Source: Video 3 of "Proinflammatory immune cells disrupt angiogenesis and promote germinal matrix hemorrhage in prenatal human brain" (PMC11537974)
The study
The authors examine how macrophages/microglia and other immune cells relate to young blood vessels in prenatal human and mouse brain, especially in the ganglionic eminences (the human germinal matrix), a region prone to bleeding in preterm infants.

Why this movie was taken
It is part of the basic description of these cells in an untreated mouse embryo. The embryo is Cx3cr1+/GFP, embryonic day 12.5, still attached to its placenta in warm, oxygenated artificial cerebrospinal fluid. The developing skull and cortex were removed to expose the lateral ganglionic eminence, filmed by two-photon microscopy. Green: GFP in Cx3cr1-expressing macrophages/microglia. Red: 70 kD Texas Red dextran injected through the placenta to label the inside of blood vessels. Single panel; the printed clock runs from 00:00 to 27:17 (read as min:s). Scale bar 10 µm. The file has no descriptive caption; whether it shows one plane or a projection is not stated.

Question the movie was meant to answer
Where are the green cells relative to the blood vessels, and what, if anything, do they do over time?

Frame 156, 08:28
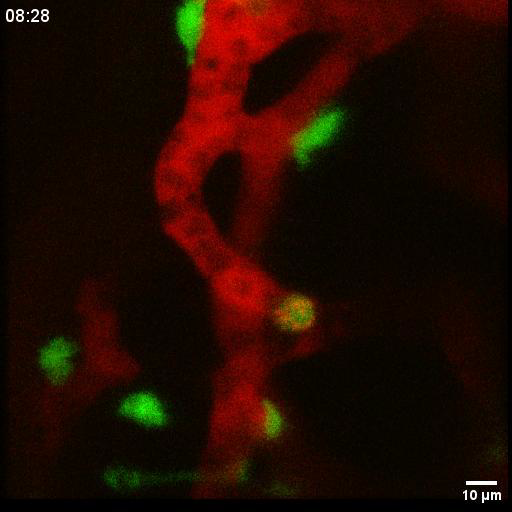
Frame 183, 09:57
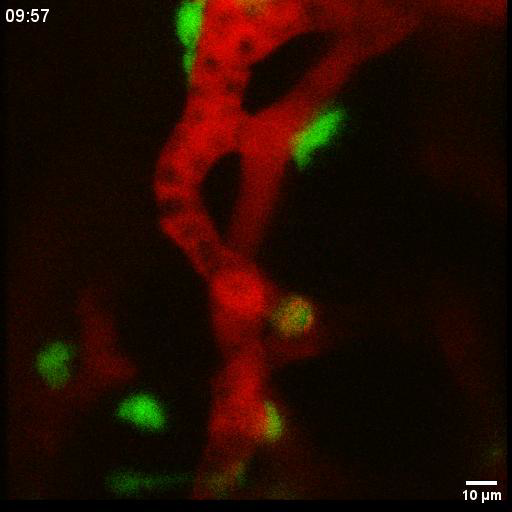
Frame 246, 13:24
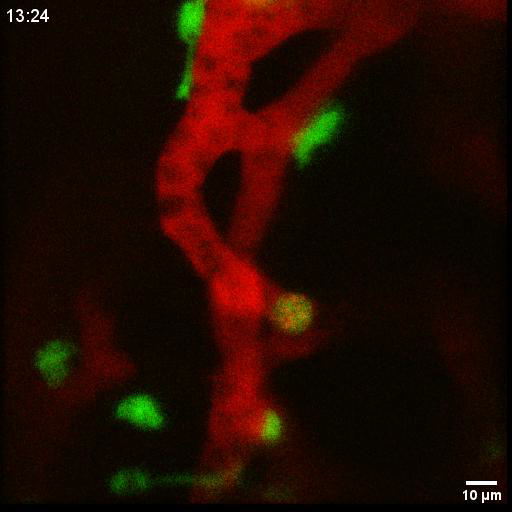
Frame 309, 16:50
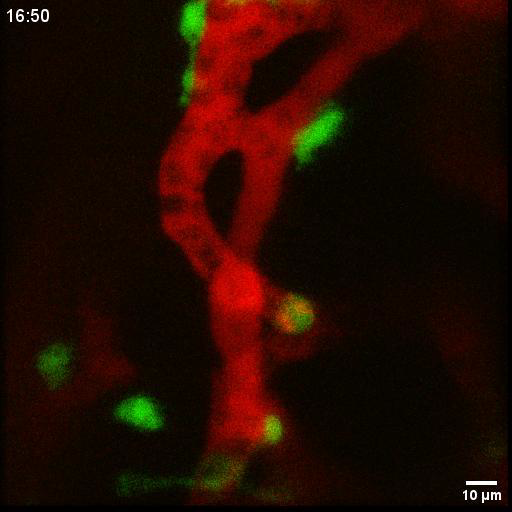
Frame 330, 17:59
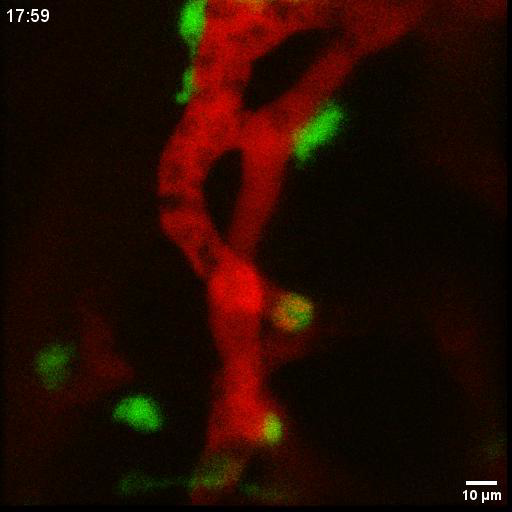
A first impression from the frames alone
One macrophage runs a long process along the vessel and takes it back without moving its body. Seen: a tip grows down the wall from about 07:00, reaches about 20 µm beyond the soma by 19:40, then is withdrawn and merges with the soma by about 26:50, while the soma stays almost in place. The route follows the wall closely. Inference: this is a complete survey cycle and not a step of crawling, so cells that look stationary by soma tracking may still sample a long stretch of vessel. What it samples (endothelium, pericytes, matrix, stalled blood) is unknown.

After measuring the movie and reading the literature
One immune cell extends and retracts an arm
In an embryonic mouse brain, one of six immune cells measured pushed a forked arm about 25 µm along a blood vessel and drew it back within about 18 minutes, but the image edge cuts off its body, so the movie cannot show whether the cell stayed still.

Two tests that the claim needs cannot be run. The cell is cut by the top of the image from about frame 60 on, so its whole body cannot be tracked, and there is no depth information. The statement that the body stayed still is therefore untested.

What is seen is one cell out of six measured. It lies against the outer wall of the widest vessel, sends out a long arm and loses it again. The tip hovers for the first eight minutes, grows down the wall at about 2.6 µm/min, slows, and peaks near 20:04. It then shortens at 2-4 µm/min until little is left by 27 minutes. At its longest the arm is about 25 µm. The tip forks; one prong lies over the vessel but displaces no more dextran than that spot did before. By the same measure the cell's reach goes from 9 to 29.5 µm and back to about 12, while five other cells vary by 3.1 µm or less.

Drift of a fixed process through focus is a poor fit, since the tip forks and curls, and green is transferred from body to arm with the total within 162-187 thousand units. It is not excluded as a contributor late on: one of the five other cells loses 43% of its green, and another doubles.

The evidence on the body is mixed. Its visible lower edge recedes, by 2.6 to 6.1 µm depending on threshold once tissue movement is removed, and some of that is dimming. During withdrawal the arm's green does not reappear in the visible body: the total falls from 183 to 102 thousand. The material may be in the unseen part, out of focus, or the cell may have shifted a few micrometres. I hold a small coupled body shift (about 45%) and a stationary body (about 40%) as nearly equal. 'A complete survey cycle and not a step of crawling' is not established. What is supported is that soma tracking would miss the stretch of wall this one arm covered.

A full wall-parallel cycle was not found in Videos 1 or 2 (0 of 3 cells tracked in Video 1), although processes that come and go are common there. The source paper describes motility and process extension near vessels but uses this movie only for vessel contact. The nearest opened paper, PMC10213237, says embryonic microglia move by extending filopodia and interact with vessels. What is left as new is one measured example. Cause, mechanism and what is sampled are untested, and the finding extends to no wider group than this cell.

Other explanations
1) Stationary-soma survey cycle (the reader's reading), about 40%. For: soma edge does not advance with the tip; in tissue-fixed coordinates it is 11.6-13.5 µm between frames 251 and 431 at threshold 130, and the soma window is level at 126-130k between frames 251 and 371. Against: edge recedes 2.6-6.1 µm overall, and the withdrawn green does not reappear in the visible soma (129k to 101k while the total falls 183k to 102k); it may sit in the unseen part of the cell.
2) A pre-existing tilted process drifting through focus, about 8%. For: one of five other cells (leftA) loses green from 94k to 53k and the lower cell gains from 33k to 69k, so axial drift or motion in depth is likely somewhere and may explain the late loss of green. Against: tip forks, curls and changes prongs within minutes; five cells keep their reach within 3.1 µm; the total is roughly level during extension.
3) A second cell sliding over the first, under 3%: the process stays joined to the soma by a neck while it grows. The neck is dim or absent at about frames 420-460, which is a weak point.
4) Side prong entering the lumen, about 2% as the main event: no dextran loss beyond baseline, though a thin prong could escape this test.
5) Registration or display artefact, under 1%: no duplicated frames; local shifts within 0.3 px in y, but the vessel hole itself moves up to 6-7 px, which is why the edge was re-measured.

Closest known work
Nearest opened: PMC10213237 (review of embryonic microglia, passages read): embryonic microglia 'widely move their cell body within the structure by extending filopodia' and interact with vascular cells; same cell type and period. Left as new: one measured wall-parallel extend-retract cycle at E12.5, with length and speed. PMC11537974 (source, passages read): same preparation, process extension and motility near vessels; no such cycle found. PMC7982483 (live-imaging review, passages read): microglial processes constantly extend and retract; mostly ramified cells, not vessel-guided. PMC8421455 (capillary-associated microglia, passages read): processes make transient vessel contacts, vessel-associated somata more stable; postnatal and adult. PMC4961461 (skin perivascular macrophages, passages read): mostly sessile cells put protrusions into vessels; adult skin, into the lumen. PMC3018482 (retina and aortic ring, passages read): microglia-sprout contacts. PMC13171100 (meningeal macrophages, passages read): calcium imaging. PMC10766266 (perivascular macrophage review, passages read): processes into the lumen. Goldmann et al. 2016 is recalled from memory as showing perivascular macrophages that extend and retract protrusions with fixed somata; PMC4968048, the id tried, was not in the collection, so this is a lead only.

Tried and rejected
My first reading, that the body clearly left the frame during withdrawal, was tested again with tissue-fixed windows and three thresholds and is now narrowed: the shift is 2.6-6.1 µm and confounded by dimming. My first statement that neighbours are stable is also narrowed: of five other cells, four keep or gain green and one loses 43%. Threshold change does not alter the tip curve. Duplicate frames: none. Dextran loss at the side prong: none beyond baseline. Clean repeat in Video 1: not found; that trace is broken by merging and dim necks. Ten searches gave no opened paper with the same embryonic wall-parallel cycle; the search matches titles and abstracts only.

